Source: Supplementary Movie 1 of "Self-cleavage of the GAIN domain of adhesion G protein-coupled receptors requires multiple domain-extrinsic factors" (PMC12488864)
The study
The authors use the human adhesion receptor ADGRE2/EMR2 (E2), which can cut itself at its extracellular GAIN domain, to ask when and where this cut happens while the receptor is made and transported in HEK293T cells, and what influences it.

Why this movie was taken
It tests the RUSH assay on wild-type, full-length (7TM) E2. The receptor carries a streptavidin-binding peptide and eGFP, and is held in the endoplasmic reticulum (ER) by an ER-localised streptavidin hook until added biotin (40 µM) competes it off. Live confocal imaging of transiently transfected cells: receptor (eGFP) shown in purple/magenta, ER marker (CellLight ER-RFP, BacMam) in green, nuclei (Hoechst 33342) in cyan; overlap of purple and green looks whitish. Single panel, brightness and contrast adjusted. One frame every 5 min, printed clock 0 to 120 min; 0 min is presumably about the time of biotin addition, but this is not stated. Scale bar 10 µm.

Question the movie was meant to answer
Does the receptor's distribution in the cell change after biotin is added, and if so, when and where, relative to the ER marker?

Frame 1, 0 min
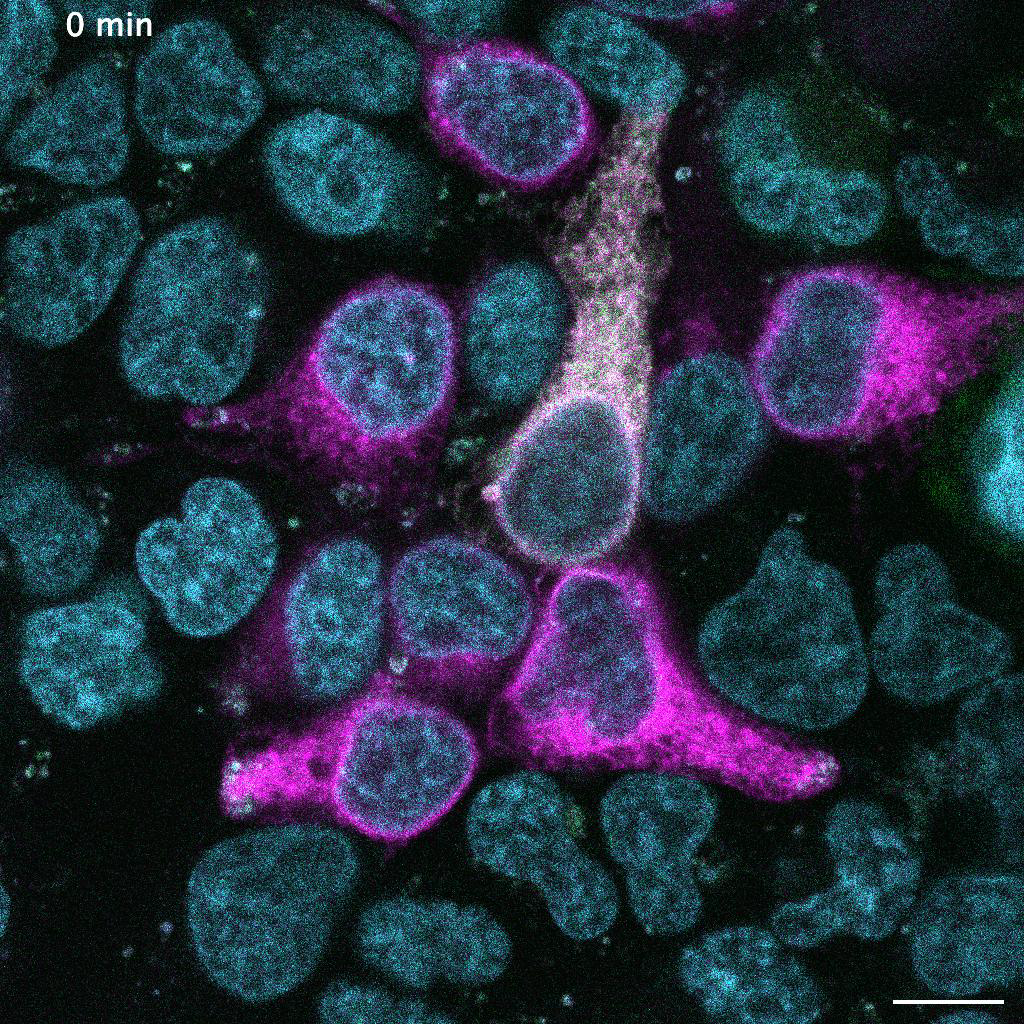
These HEK293T cells are making human E2, a seven-pass adhesion receptor whose extracellular GAIN domain can cut itself. Such receptors are normally inserted into the ER membrane as they are translated, fold and gain N-glycans there, then leave in COPII carriers for the Golgi and the plasma membrane. Here the streptavidin hook grips the receptor's binding peptide and holds it in the ER. Biotin occupies the same streptavidin sites, so adding it should free the accumulated receptor as a roughly synchronous wave. The movie can report where E2 is, but not whether it has been cut.

At 0 min the receptor looks ER-retained. It rims the nuclei, as expected because the outer nuclear envelope is continuous with the ER, and fills the cytoplasm as a mesh out into the cell extensions. In the elongated central cell, the one clearly carrying both labels, E2 and ER-RFP overlap almost throughout. The other receptor-positive cells show little ER marker, probably because BacMam delivery was patchy, so there the nuclear rim and mesh must identify the ER. Expression varies widely, and many neighbours make no detectable receptor. I see no convincing compact Golgi-like pool beside the nuclei and no distinct cell-surface outline, so the hook appears to be holding most of the receptor.

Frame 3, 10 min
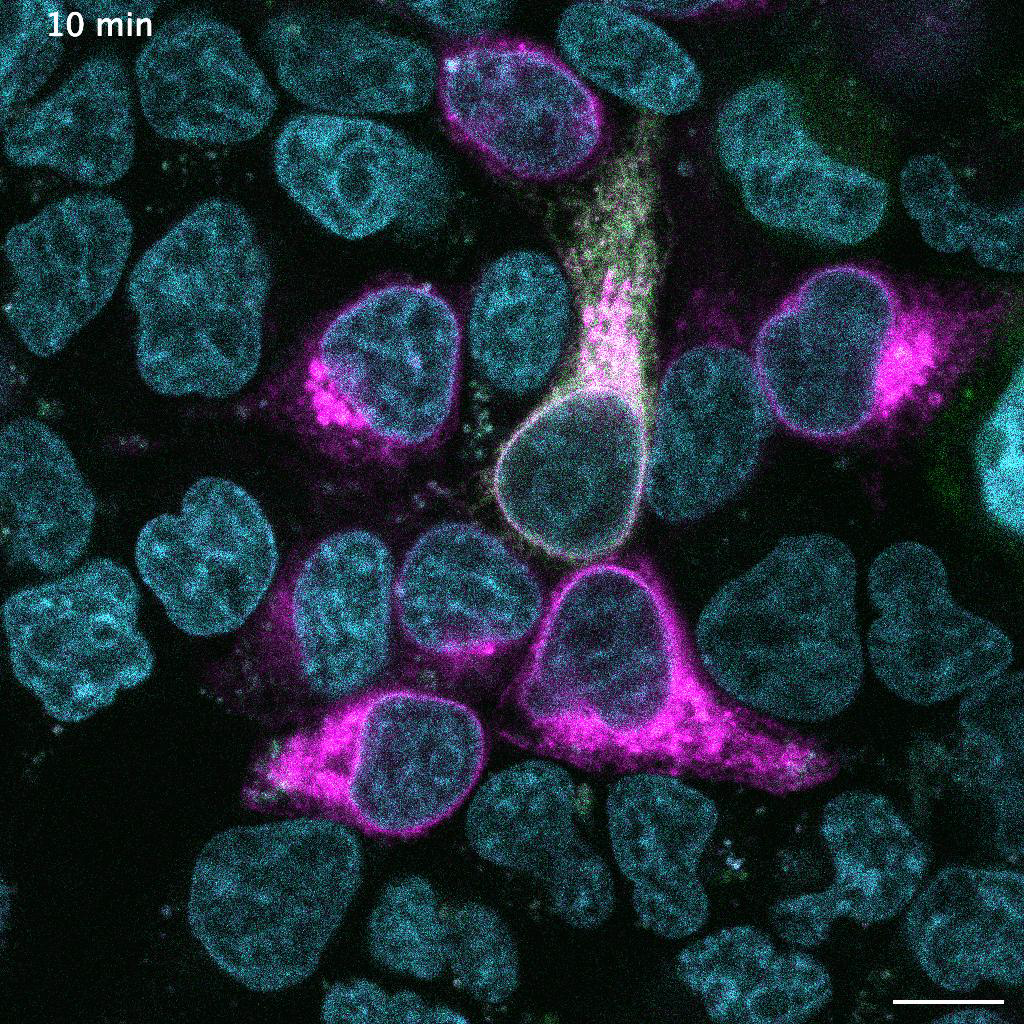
E2 is now leaving the ER and gathering beside the nucleus, as expected if biotin has freed it from the hook. By 5 min the moderately expressing cells on either side of the elongated cell have small juxtanuclear clusters, and so does a weakly expressing cell in the lower group. By 10 min these are bright and lumpy, while receptor in the outlying mesh has dimmed. The elongated cell gives the best evidence: E2 concentrates in streaks and patches next to its nucleus, whereas along the process ER-RFP holds steady and E2 has fallen by roughly a quarter. A focus shift or bleaching would not easily separate the two markers this way.

The receptor has probably entered COPII carriers, which dynein typically moves along microtubules towards the Golgi. Without a Golgi marker, the cluster could be Golgi, ER–Golgi intermediate compartment or both. Nuclear rims remain labelled, so export is incomplete. The brightest cells look clumpier but keep much diffuse receptor, perhaps because their larger load takes longer to export or near-saturated signal hides the change. No clear surface outline has appeared.

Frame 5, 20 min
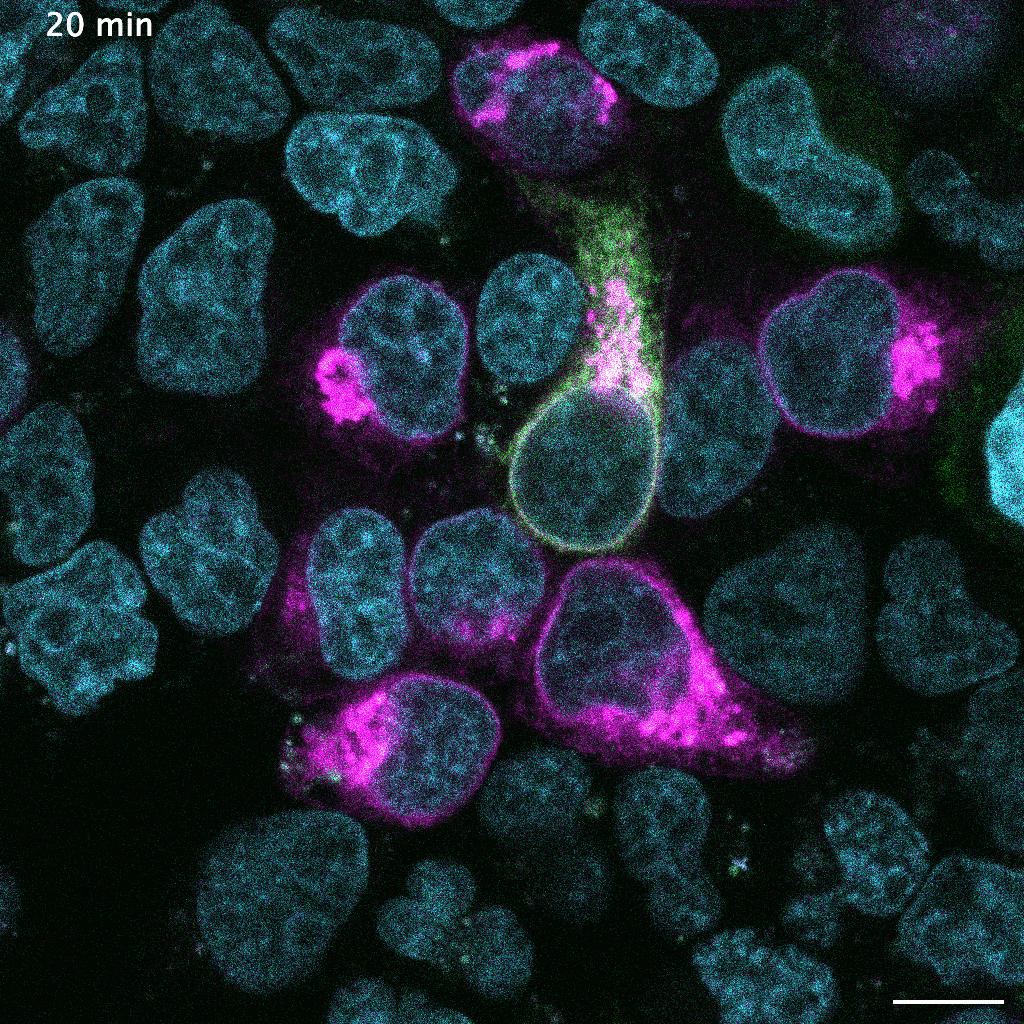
E2 is now moving from the ER into a compact juxtanuclear compartment that looks increasingly like Golgi. In the two moderately expressing cells flanking the elongated one, the loose clusters tighten into dense, curled bodies while E2 in the surrounding mesh fades. In the elongated cell, the outer process shifts towards ER-RFP alone as E2 gathers in ribbon-like streaks beside the nucleus; the nuclear rim lags, its E2 relative to ER-RFP still about two-thirds of the starting value. The far ER therefore appears to empty before the nuclear envelope. Some overlap persists beside the nucleus, probably because ER membranes lie closer to the Golgi than confocal microscopy can resolve.

The cell beyond the process tip shows ribbons by 15 min that brighten by 20 min, although its nucleus also changes plane, so its Golgi may have been out of section earlier. The brightest cells now show distinct clumps above a dimmer background, supporting slower clearance of a larger load rather than failed release. Persisting nuclear rims mean that some E2 remains in, or is still entering, the ER. I see no convincing plasma-membrane outline, so Golgi arrival appears to outpace any surface delivery.

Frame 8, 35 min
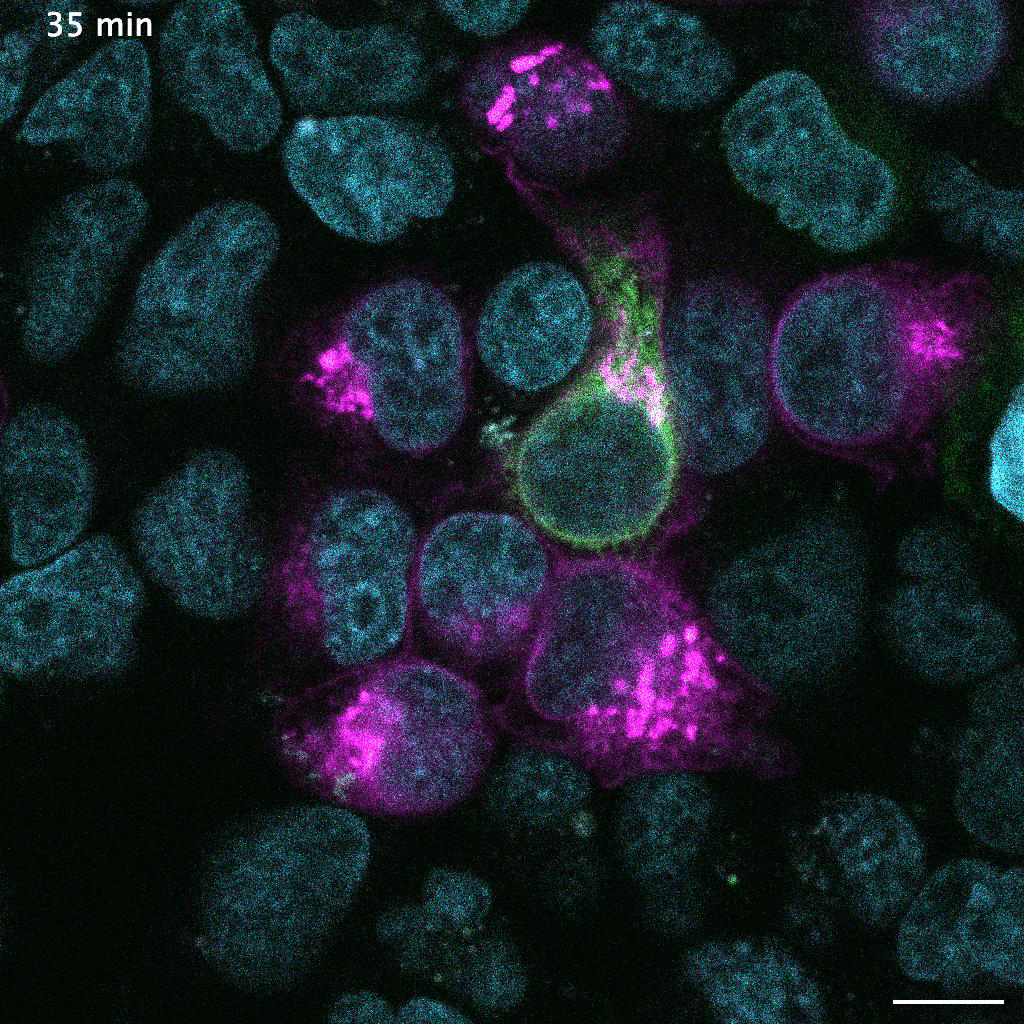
E2 now appears to be moving beyond the juxtanuclear compartment, with the first plausible signs of surface delivery. From about 25 min, faint E2 edges bound the process of the elongated cell, the rounded lower cell and the right-flanking cell. By 30–35 min these are clearer, E2 also traces borders between the lower cells, and the Golgi-like cluster of the right-flanking cell has shrunk and dimmed. E2 outlines the far end of the process where ER-RFP is weak, and by 35 min a wavy E2 strand without obvious ER-RFP runs from there to the slow cell beyond, so this pool is unlikely to be ER. Probably post-Golgi carriers are fusing with the plasma membrane, although a focus shift, suggested by changing nuclear sections, could also have exposed thin cell edges.

ER emptying continues: the elongated cell's nuclear rim is now mostly ER-RFP, with E2 left mainly in juxtanuclear ribbons. In the brightest cell, E2 resolves into separate bodies as the background falls. At over 1 µm, these are more likely Golgi elements than single carriers. Substantial juxtanuclear E2 remains, so surface delivery is only beginning.

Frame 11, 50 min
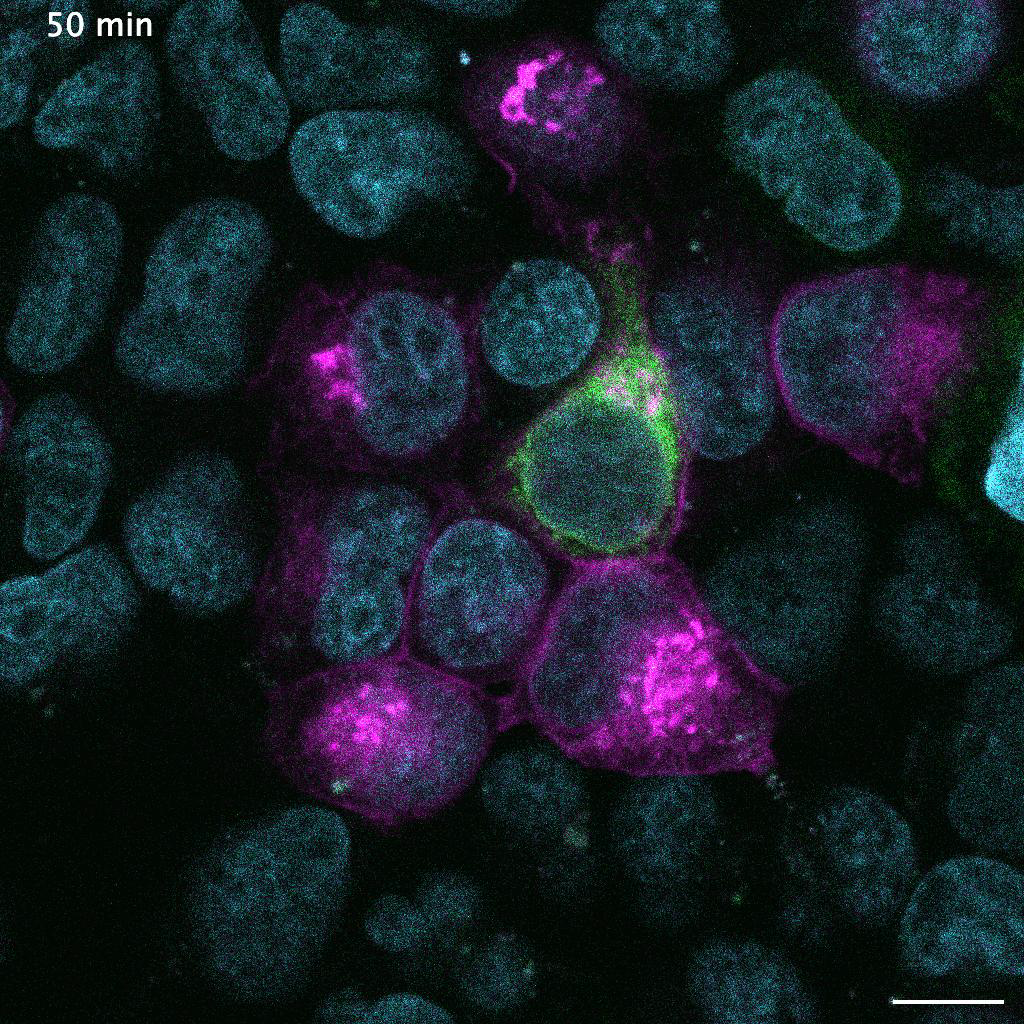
E2 is now passing from the juxtanuclear compartment to the cell surface, and the case for plasma-membrane delivery is firmer. By 45–50 min, continuous E2 lines follow the contacts between the lower cells, and a thin line runs about 1.5 µm outside the ER-RFP rim along the elongated cell's flank, so it is unlikely to be ER, although a close neighbour's membrane could contribute. Wavy E2-bearing strands without ER-RFP also link the shortening process to the slow cell beyond it at 40–45 min and break up by 50 min; these are probably retraction fibres, which are plasma membrane drawn out as cells part. The left-flanking cell gains ragged, E2-bearing edges as its Golgi-like cluster shrinks.

The right-flanking cell's cluster has faded into haze by 45 min while E2 persists along its ruffled margin. This could be Golgi drainage, but the section is shifting, as blurring neighbouring nuclei show, so the cluster may have left focus. Its nuclear rim now shows mainly where the nucleus abuts the cell edge, where nuclear envelope and plasma membrane are hard to separate.

In the brightest lower cell, the large bodies give way to smaller, more closely packed ones, probably Golgi elements regrouping or emptying. The cell beyond the process keeps bright ribbons, so Golgi exit is less synchronous than ER exit.

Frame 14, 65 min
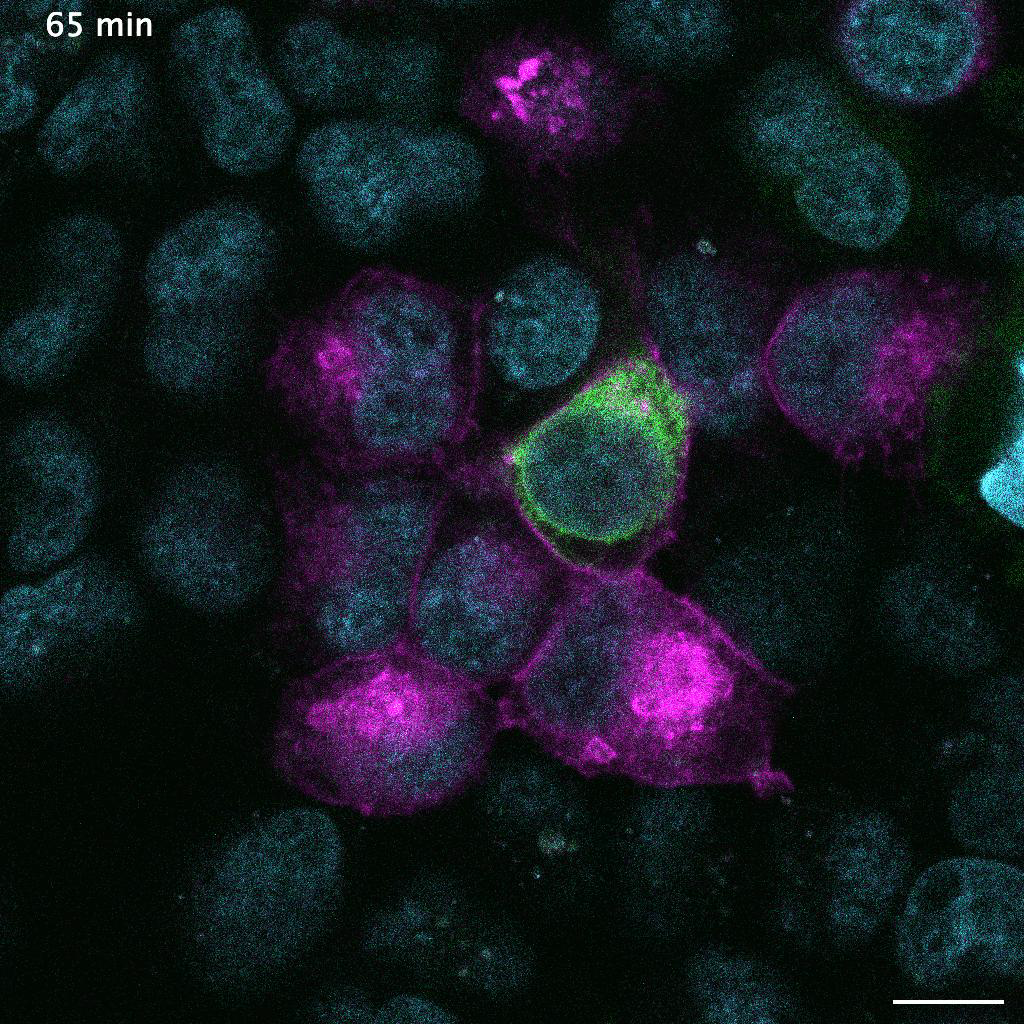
E2 is now established at the plasma membrane. The elongated cell shows this best: by 65 min a thin E2 line traces most of its body, separated at the base from ER-RFP by a strip of cytoplasm. Parts of this outline face neighbours without detectable E2, so the earlier doubt about a borrowed membrane weakens. Its juxtanuclear E2 has shrunk to a few spots, and its process has largely left the section or retracted.

The left-flanking cell's cluster dwindles to a small ring-like body in haze while its edges sharpen, consistent with Golgi drainage. In the brightest lower cell, separate bodies merge into a dense mass beside the nucleus as its outline becomes distinct, so a large pool is still in transit, although a changing section or saturation could contribute. An E2-bearing ring also appears near this cell's lower margin at about 60 min.

The right-flanking cell regains textured, partly ring-like juxtanuclear E2; this may be Golgi returning to focus or endosomes collecting internalised receptor. The cell beyond the process still holds bright ribbons.

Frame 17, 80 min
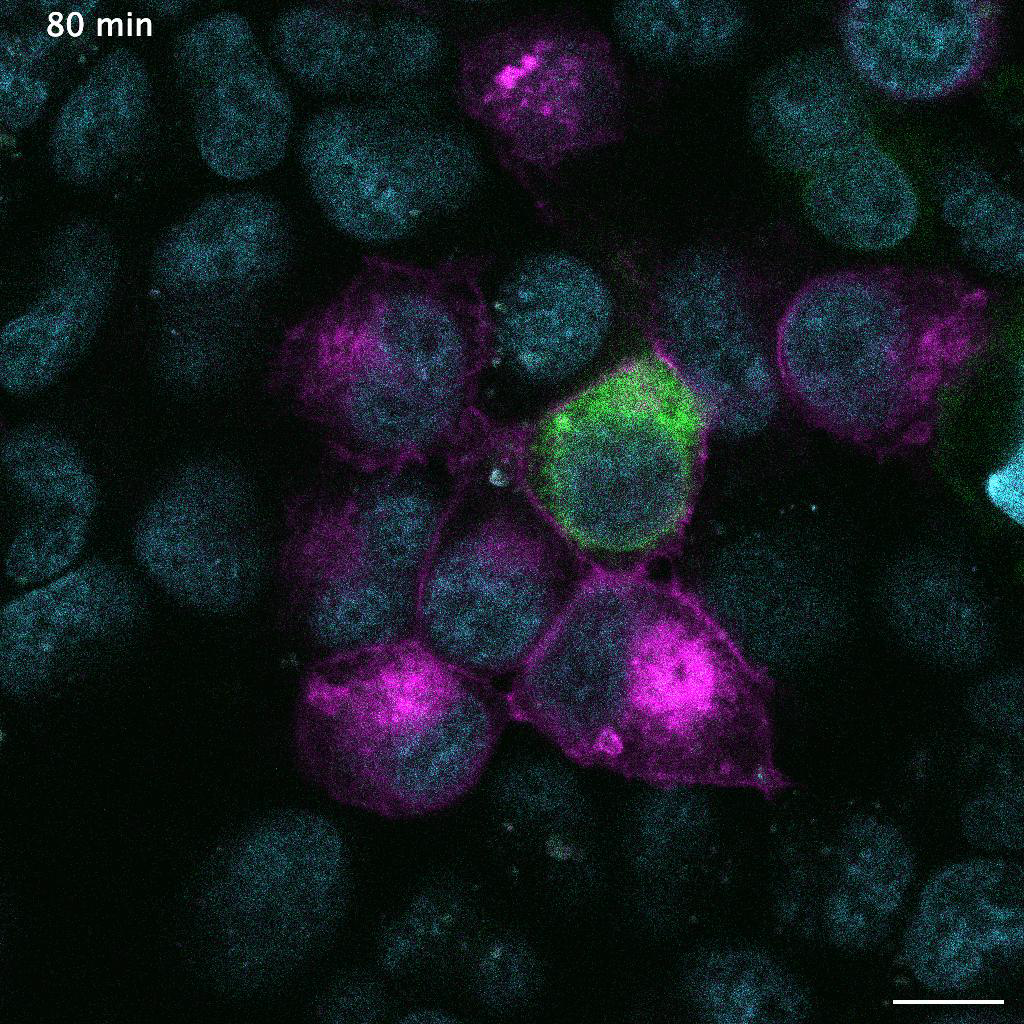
The system keeps E2 on the surface while the visible Golgi-like pools dwindle at a pace that differs between cells. The left-flanking cell's ring-like body persists to 70 min, then disperses into haze by 80 min while E2 stays on its ragged edges. Its nucleus blurs and fine surface texture appears over it, so part of this loss may be the section moving out of the Golgi rather than drainage. The elongated cell loses its last distinct juxtanuclear spots but keeps its E2 outline outside the ER-RFP, although ER-RFP now spreads over the nucleus, so the section has shifted here too and could hide some Golgi.

The slow cell beyond the process is probably continuing to drain: its ribbons shrink to a few bright bodies among scattered puncta, and its margin becomes better defined. The brightest lower cell keeps a dense, rounder mass of unchanged area that is only partly saturated, suggesting that its larger load outlasts this interval. The E2-bearing ring, 2–3 µm across, stays near its lower margin throughout, too large for an ordinary transport carrier; it may be a membrane fold or a large endocytic vacuole. Surface E2 does not clearly brighten, so delivery may be slowing or balanced by uptake.

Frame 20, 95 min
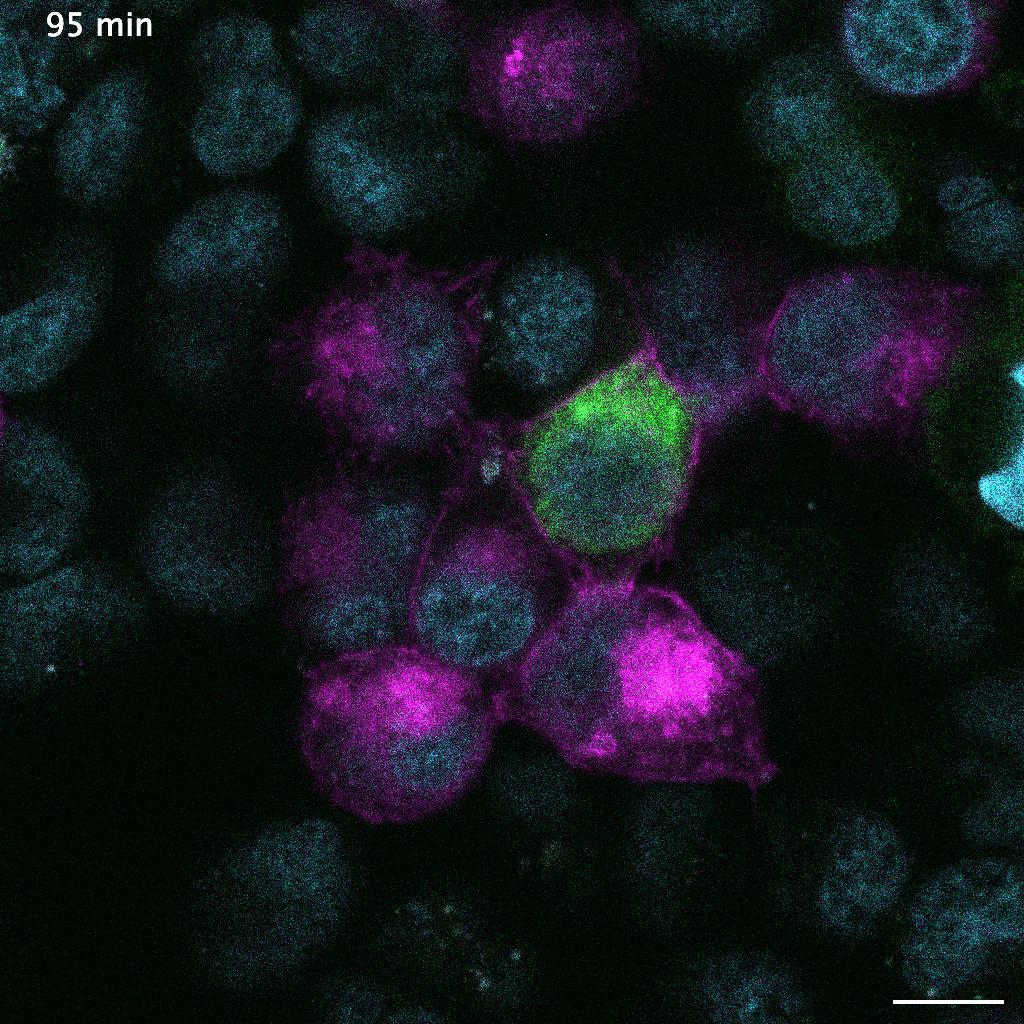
The system is near a late plateau: E2 stays at the cell surface while most remaining Golgi-like pools dwindle slowly and unevenly. The formerly elongated cell, now compact, gives the cleanest evidence. By 90 min its base tapers to a narrow neck against the brightest lower cell; ER-RFP has largely left the neck, but E2 lines its sides as thin boundaries around dimmer cytoplasm. At 95 min a fine E2 strand without ER-RFP also crosses the cell-free gap beside the neck, probably a retraction fibre. The surface pool therefore appears to follow the plasma membrane as the cells shift, although at the contact itself either cell could own the signal.

In the slow cell beyond the process, the bright bodies shrink to one or two spots in haze by 95 min, supporting continued drainage, though the cell also rounds and may change section. The left-flanking cell bears E2 on spiky protrusions, while grainy signal over its nucleus suggests a section grazing the surface. The brightest cell's dense mass has not declined and is, if anything, slightly larger; a few puncta nearby could be outgoing carriers or endosomes. Ongoing synthesis could be refilling it, because biotin should keep the hook from holding new receptor.

